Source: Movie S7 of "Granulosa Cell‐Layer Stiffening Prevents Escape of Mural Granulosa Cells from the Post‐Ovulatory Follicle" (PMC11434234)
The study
The authors culture mouse ovarian follicles that can ovulate in the dish, and test what focal adhesions do in the mural granulosa cells (mGCs), the follicle cells that form the corpus luteum after ovulation. The cumulus cells and the oocyte form the cumulus-oocyte complex (COC).

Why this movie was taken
To film ovulation without manual puncture in follicles given control or knockdown lentivirus. Left panel: si-Control (scrambled shRNA). Right panel: si-VCL+TLN1, RNA interference against vinculin and talin 1, two structural proteins of focal adhesions. Virus was added 48 h before transfer to ovulation-inducing medium containing hCG; follicles went to the live imager 8 h after transfer. Images are greyscale, with no fluorescent marker described for this movie. Frames were taken every 6 min; no clock is seen in the frames supplied, and the exact start and end times are unsure. Panels may appear one after another. Scale bar 200 µm. Coloured outlines, arrows and text are author annotations, not signals.

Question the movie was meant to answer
What leaves the follicle during and after ovulation, and does this differ between control and knockdown?

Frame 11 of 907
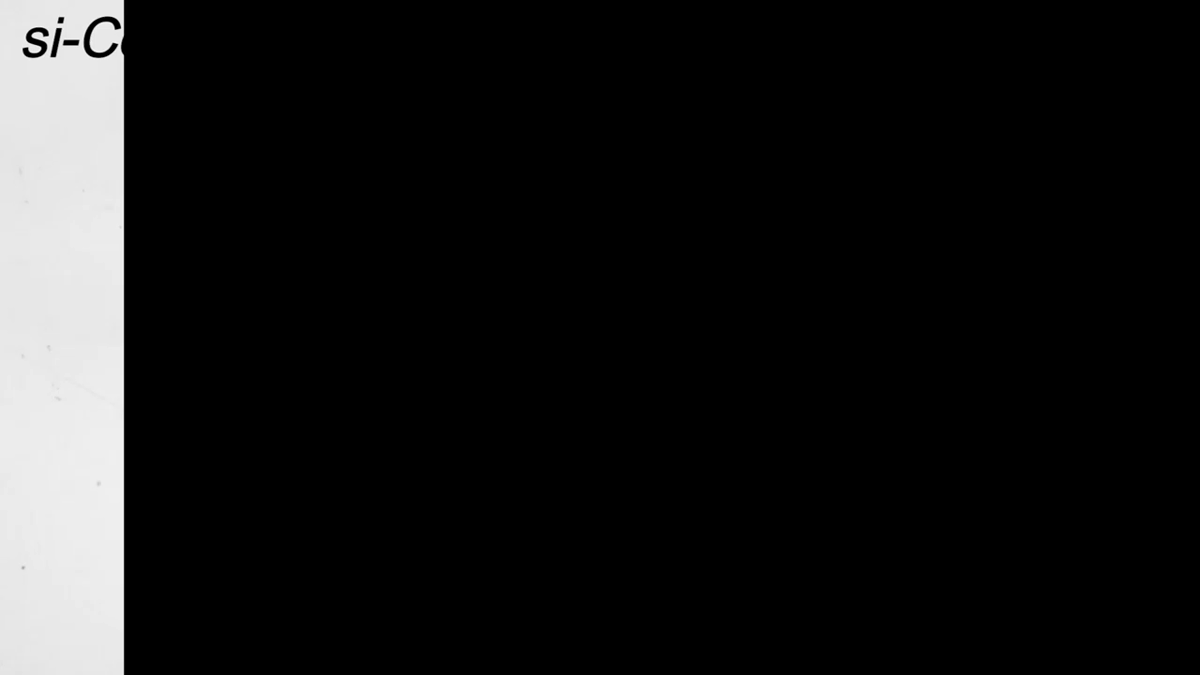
The system is a cultured mouse ovarian follicle preparing to ovulate. Mural granulosa cells line its inner wall on a basement membrane, with theca cells outside; cumulus cells surround the oocyte, and together they form the COC. In ovulation generally, hCG acts through LH receptors, mainly on the mural cells, which relay EGF-like signals to the cumulus. The oocyte then resumes meiosis, the cumulus secretes a hyaluronan-rich matrix and expands, and the wall thins and ruptures at one site. The COC leaves, while most mGCs stay behind and luteinise into the progesterone-secreting corpus luteum.

Something must hold the mGCs in place as the wall opens. Focal adhesions are a plausible anchor: talin 1 links integrins bound to matrix to actin, and vinculin reinforces that link under tension. Depleting both tests whether weakened anchorage lets mGCs escape with or after the COC, or alters rupture itself.

The follicle's state cannot yet be read. Only a strip of the control panel has been revealed, showing nearly empty medium with a few small specks that cannot be identified as cells. No follicle wall, COC or knockdown follicle is in view. By the protocol, imaging began about 8 h after hCG exposure, so ovulatory signalling should already be under way, but this frame cannot confirm it.

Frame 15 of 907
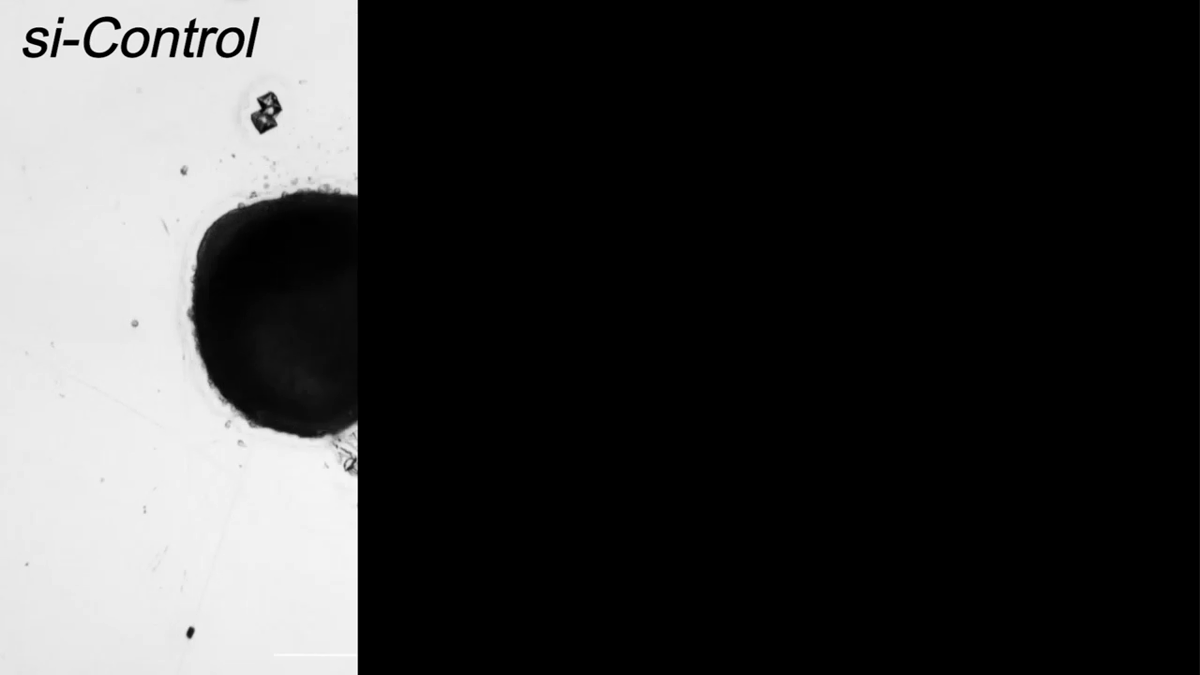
The control follicle is now partly in view, and the exposed part of its wall is still closed: a smooth, continuous contour with no COC or stream of cells crossing it. This is the panel being uncovered, not follicle growth or movement; the exposed edge keeps its shape and position. The tissue looks almost opaque because many packed layers of theca and granulosa cells block the transmitted light, so mGCs, antrum and COC cannot be told apart inside.

Small rounded cells or fragments cling to the surface, and a thin pale fringe surrounds it. These are probably theca or stromal remnants left from isolation, and the fringe could be partly optical. Irregular material touches the lower wall where the view is cut off. It could be attached stroma or debris, and its presence alone does not show rupture.

Within the follicle, hCG-driven COC expansion and wall remodelling are probably under way, but neither is visible yet. The intact contour serves as the baseline for judging what later leaves.

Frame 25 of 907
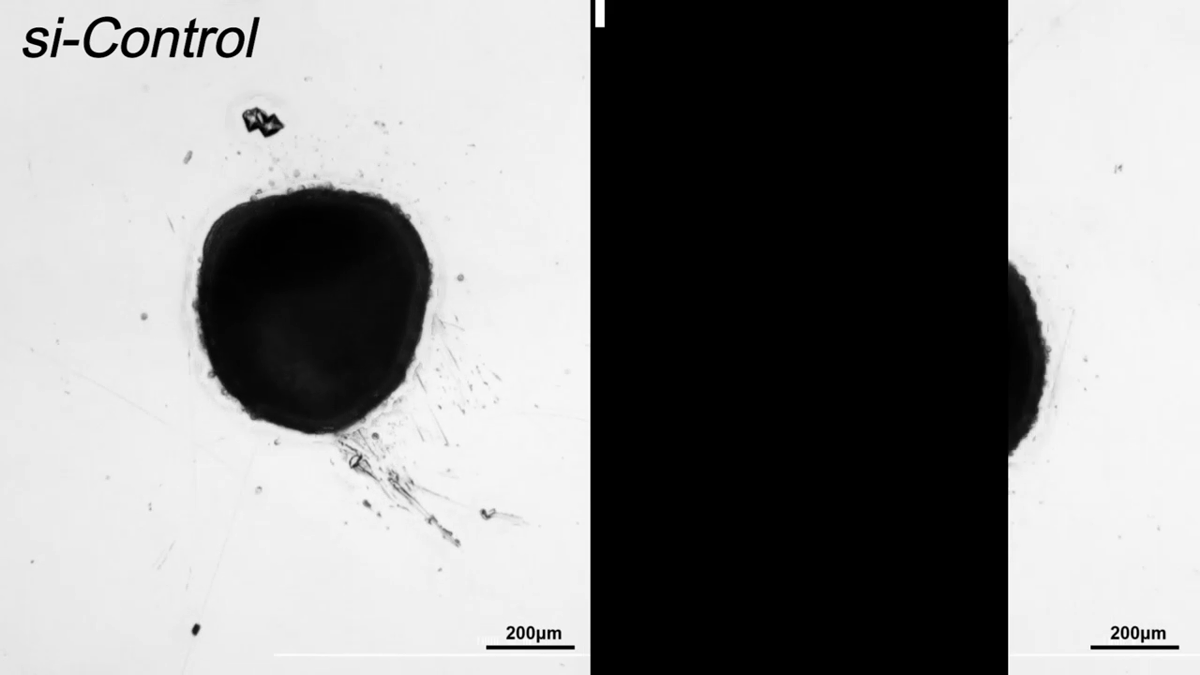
The control follicle is holding its contents. With its outline now fully exposed, the wall is closed all the way round, and no COC or mGCs are crossing it. At roughly 520-560 µm across, it is in the range reported for large antral mouse follicles, big enough for its mGCs to be LH-responsive. Its size and shape barely change, so any loosening of the wall by proteases, or COC expansion inside, has not yet deformed it.

The material below the wall is now seen to be a fan of fine strands with a few small cells, and it neither lengthens nor moves away. That argues against ongoing release through a rupture. It is more likely theca or stromal outgrowth, or matrix strands stuck to the dish.

The si-VCL+TLN1 follicle is just coming into view. Its exposed edge is rounded, slightly knobbly and unbroken, with nothing streaming from it, so losing vinculin and talin 1, if the knockdown worked, has not visibly disrupted this part of the wall. The rest is still hidden.

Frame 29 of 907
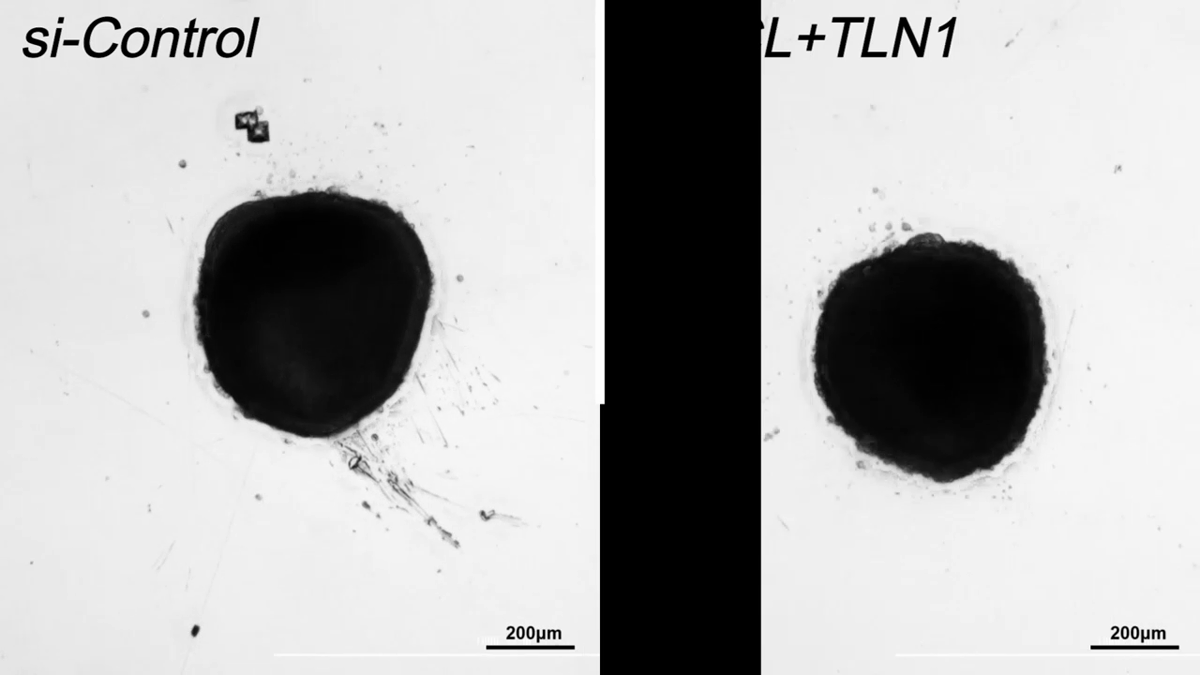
Both follicles are still closed before ovulation. The si-VCL+TLN1 follicle, now exposed all the way round, is about 520-530 µm across, much like the control, so the two enter the comparison at a similar size. Before rupture, the knockdown wall keeps its overall form without an obvious collapse. Cell-cell junctions, the basement membrane and the theca could all support it, and residual vinculin and talin 1 may remain.

The knockdown surface is knobblier, and a translucent dome about 90 µm wide sits on its upper wall with a few loose rounded cells nearby. The dome was there when that region was uncovered and has not clearly grown, so it is probably a clump of attached theca or stromal cells. An early bulge at a future rupture site is possible, but nothing streams from it.

The control keeps its closed contour apart from a slight shift, and its fan of strands is unchanged. Neither follicle has visibly released a COC or a mass of mGCs.

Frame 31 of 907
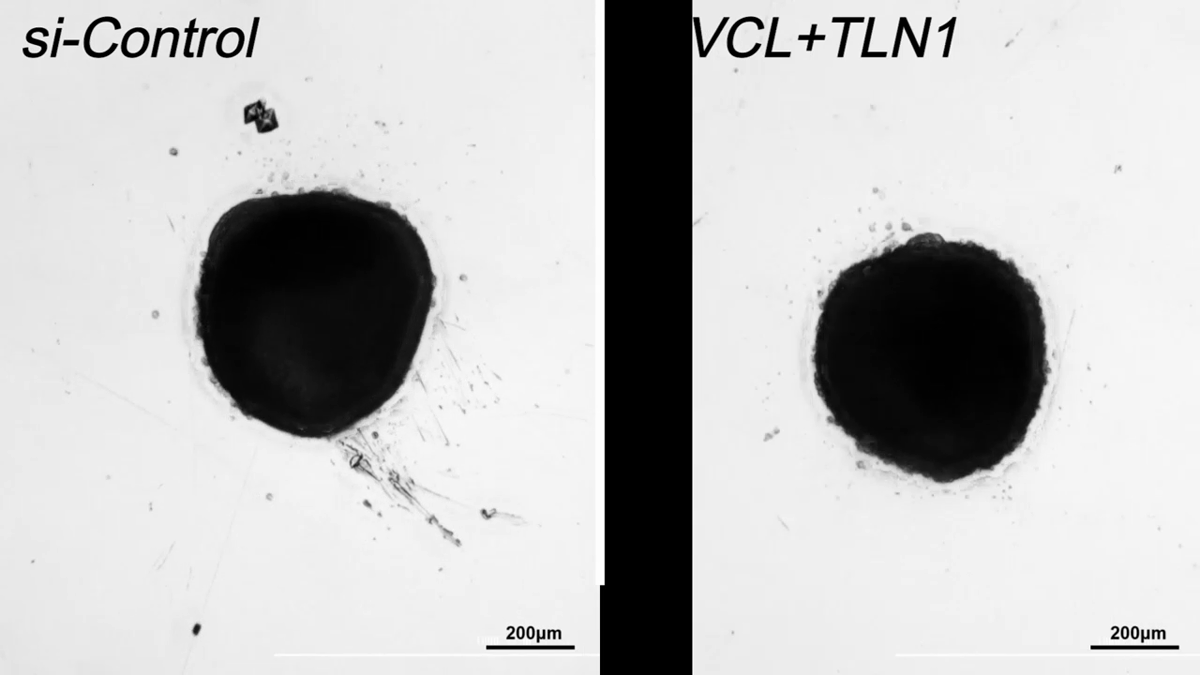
The control follicle is still holding its COC and mGCs: its wall stays closed and shifts by no more than a few micrometres, too little to call swelling or contraction. Nearby loose particles drift by about 25-30 µm, while the fan of strands beside the lower wall keeps its shape and position. This supports the idea that the strands are attached to the dish or follicle, probably as stromal outgrowth or matrix, rather than cells flowing out. Any loosening of the wall or cumulus expansion is still hidden inside the opaque tissue.

The si-VCL+TLN1 follicle is also closed, but even its loose surrounding cells have not moved, so this panel may be a held image while it is uncovered. My earlier point that its dome had not grown is therefore weak evidence about what the dome is. The knockdown's stillness cannot yet be read as stable mGC anchorage or delayed rupture.

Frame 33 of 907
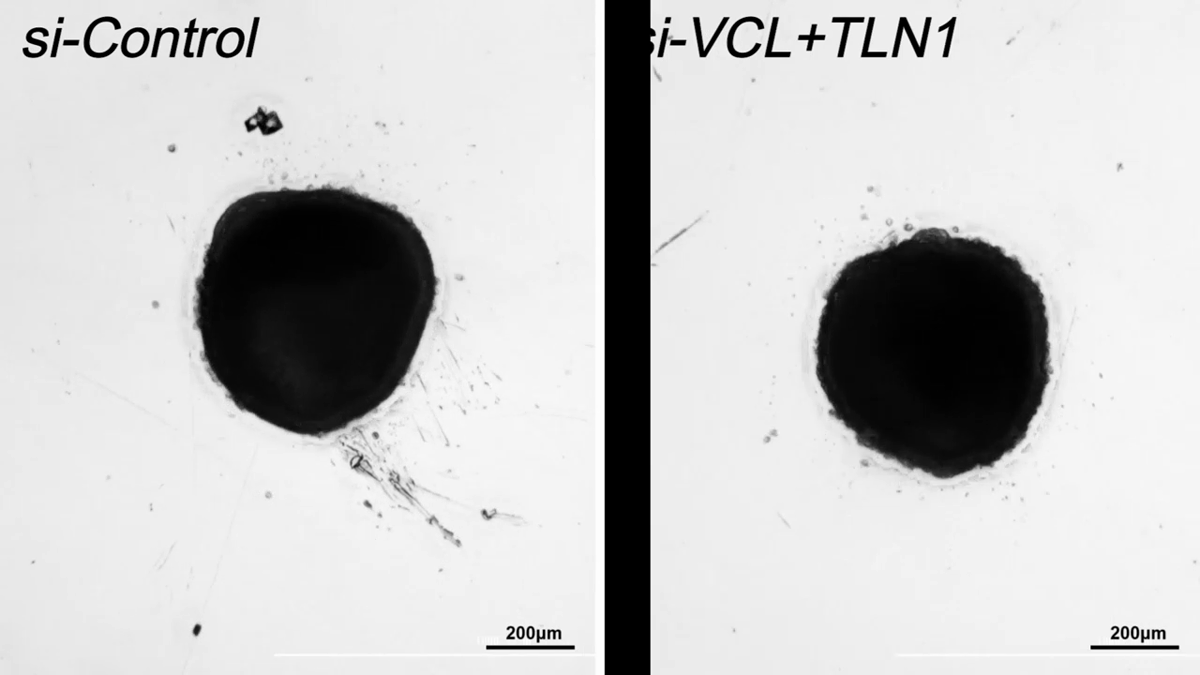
Both follicles are still holding their COC and mGCs, and neither wall has opened. The si-VCL+TLN1 panel is now changing: the loose rounded cells beside the dome have rearranged, and the follicle has moved by roughly 10 µm with its width and outline nearly unchanged. My held-image caution therefore applies only up to the previous frame. This is a shift of the whole follicle, probably slight settling or stage drift, rather than the swelling or local bulging that might come before rupture.

The dome moves with the wall and does not enlarge or shed cells, which modestly favours attached theca or stromal cells over a developing rupture site. A few minutes is too short to decide.

The control wall also shifts slightly but stays closed. So far, targeting vinculin and talin 1 has not caused visible mGC loss through an intact wall. Whether the mGCs stay anchored once the wall opens remains untested.

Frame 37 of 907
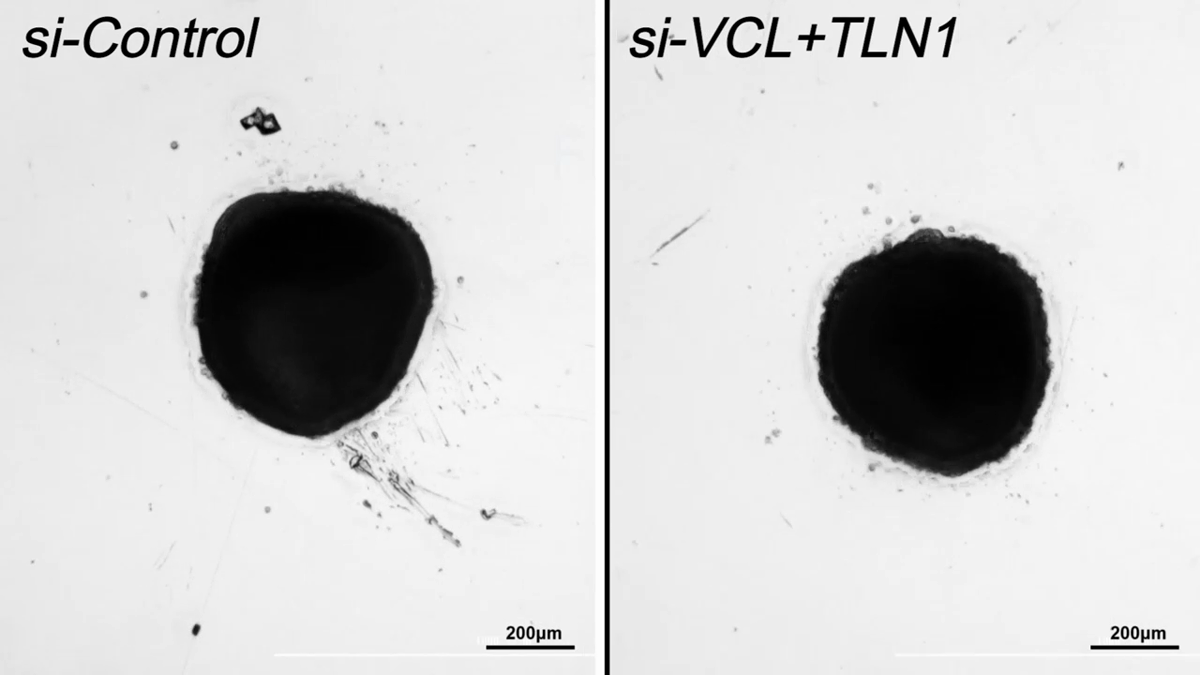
Both follicles remain closed, with the COC and mGCs still inside. Over this short interval neither wall bulges, thins visibly or sheds a stream of cells. The knockdown panel shows one new image and the control at least two, so if each new image is one acquisition only about 6-12 minutes of follicle time have passed, too little to show slow wall remodelling. The control contour shifts by only several micrometres, which is too little to separate wall contraction or swelling from slight settling. Its fan of strands stays in place while a loose cell nearby drifts roughly 30 µm, again favouring attached stroma or matrix over outflow.

Beside the knockdown dome, a few rounded cells rearrange, but the dome neither enlarges nor opens. They are probably loosely held theca or stromal cells on the outer surface, and nothing shows mGCs crossing the wall.

Proteolysis of the wall and cumulus expansion may be advancing inside the opaque tissue. So far the two conditions look alike, as would be expected if mGC anchorage matters mainly once rupture gives the cells a way out.

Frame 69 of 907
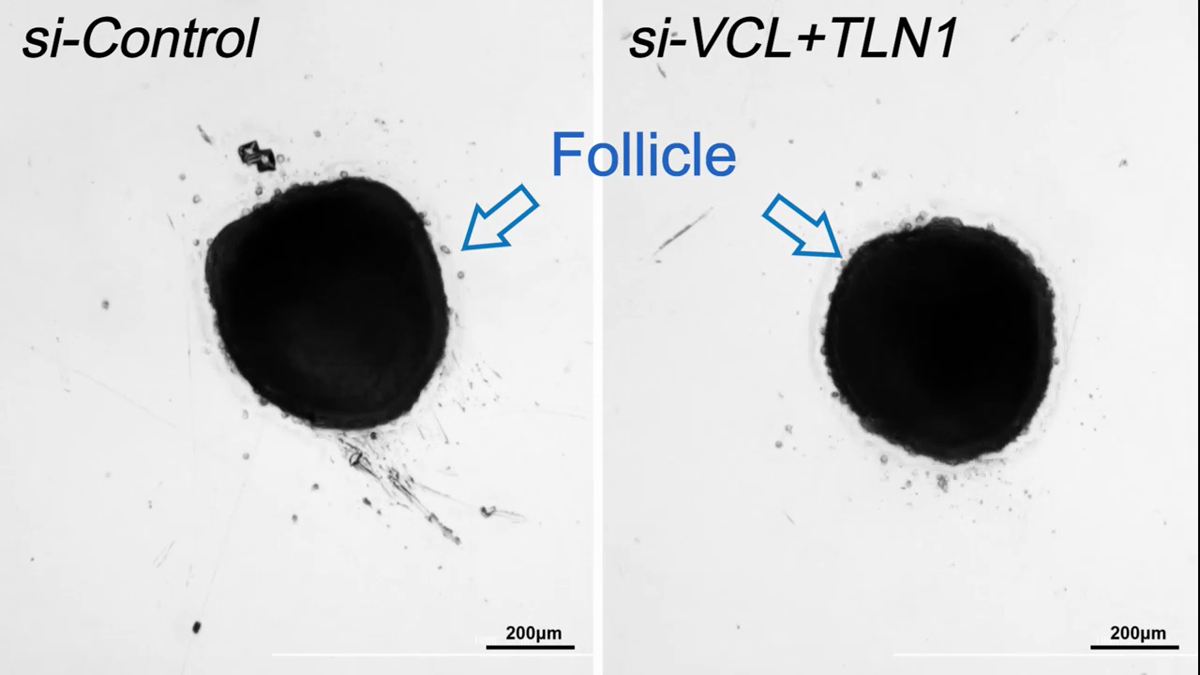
Both follicles are still intact and holding their COC and mGCs, but neither is firmly fixed to the dish. The control follicle turns as a unit by roughly 30°, gradually at first and then with quicker steps late in the interval. Its flattened side and shoulders tilt together, so this is mainly rotation rather than a local bulge. Settling or medium flow probably tipped it; theca contraction is possible, but no squeezing shows. Its projected area also creeps up by 2-3% while the knockdown's stays level. That could be slight swelling: in other isolated mouse follicles hyaluronan draws in fluid before rupture (PMC11567896). So small a change could equally be a roll.

The strands below stay put while the wall turns past them, so they are stuck to the dish rather than, as I had allowed, to the follicle. They are not mGC outflow.

The si-VCL+TLN1 follicle shifts by about 20-30 µm at similar size, leaving a few small cells beyond its lower wall. These are probably loose surface cells left behind, as no opening is visible there. Its dome now looks flatter, probably from slight turning, which further weakens the idea of a growing rupture site.

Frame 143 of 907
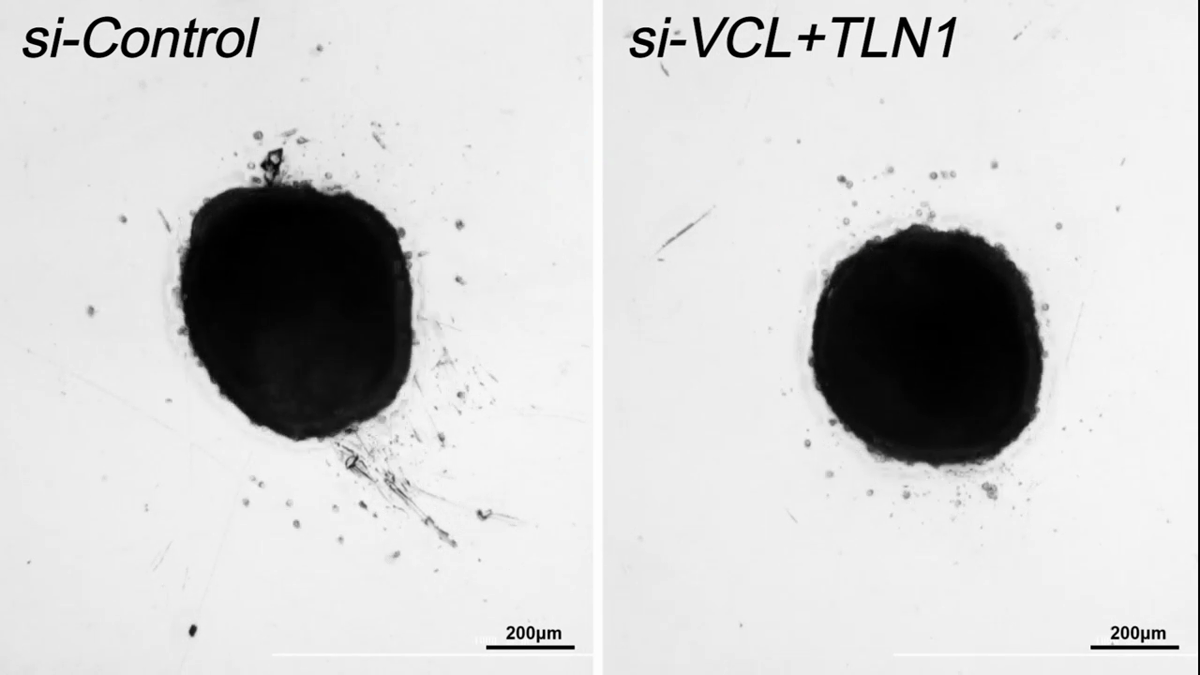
Both follicles still hold their COC and mGCs, and neither wall opens, but the control has swollen a little. Its projected area rises smoothly to about 5% above its early value, through many changes of angle, then levels off, while the knockdown's stays within about 1%. The steadiness favours real swelling over rolling. In isolated mouse follicles, hyaluronan drives such fluid uptake before rupture (PMC11567896); that is the probable cause here, though nothing marks hyaluronan.

The control otherwise rocks. Its flattened face slowly tilts one way, then swings back past its starting angle in quick late steps as the follicle slides roughly 70 µm sideways. That reversal fits a loosely settled body tipped by medium movement or uneven attachment; no squeezing or local bulge shows.

Small rounded cells become somewhat more numerous around both follicles. They are probably theca or stromal cells detaching or crawling from the surface, although some beside the control may simply have been uncovered when it slid. mGC leakage cannot be excluded without a marker, but no breach or stream feeds the scatter, and its presence in both conditions argues against an effect of losing vinculin and talin 1.

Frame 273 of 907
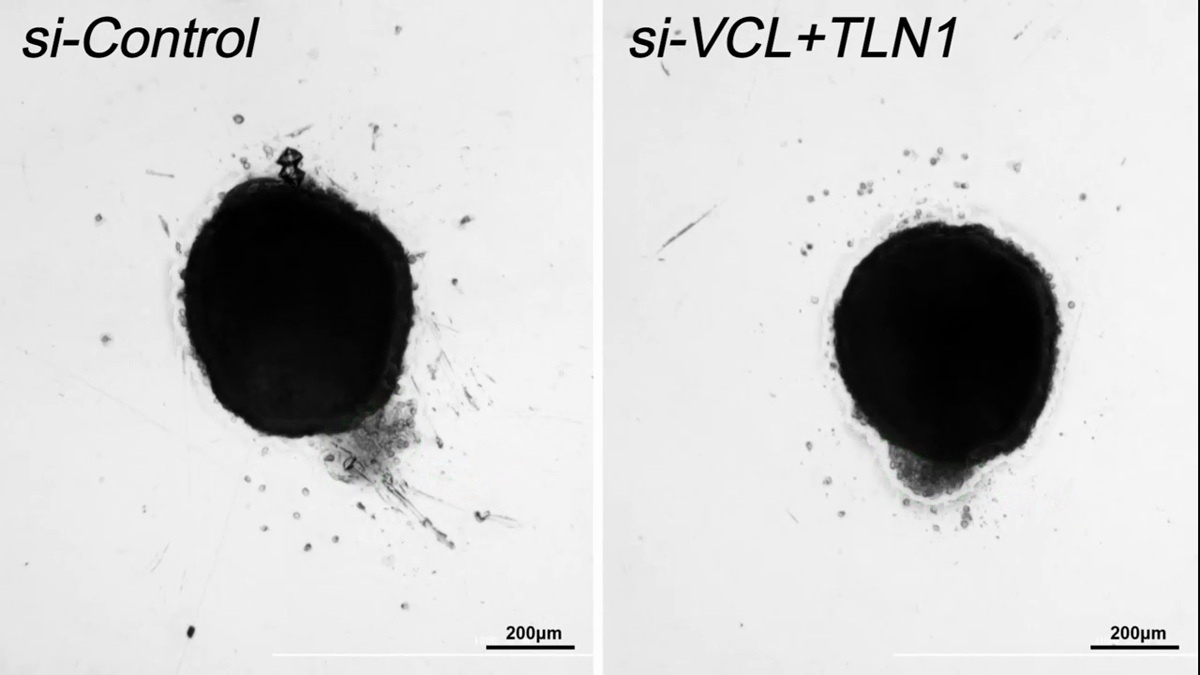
Both follicles have now ruptured and begun to ovulate, each pushing a granular, translucent mass through one site in the lower wall. The authors outline both masses as COCs. Their translucency and visible single cells fit cumulus cells spread apart by hyaluronan matrix. Neither oocyte can be identified with confidence: a smooth-edged rounded body about 90 µm across shows at the control mass's front in the last fresh images, oocyte-sized, but a bleb of clear matrix would look alike. Accompanying mGCs cannot be excluded.

In each follicle the outflow goes from first bulge to a mass roughly 100 µm out within six or seven fresh images, about 30-40 minutes at 6 min each. Depleting vinculin and talin 1 therefore prevents neither rupture nor COC exit. The two openings look simultaneous, but before them the control image changes about twice as often as the knockdown's, so the panels need not share a clock and relative timing cannot be read.

The control also rolls as it opens, carrying its exit site toward the strands. The control's COC looks looser and the knockdown's more compact, which may only reflect how far each has emerged. The knockdown follicle shifts away from its COC, possibly by recoil. It ruptures far from the dome, further evidence that the dome marked no exit site.

After emergence even loose cells freeze in both panels while annotations appear, so this is a held image and says nothing yet about later mGC retention.

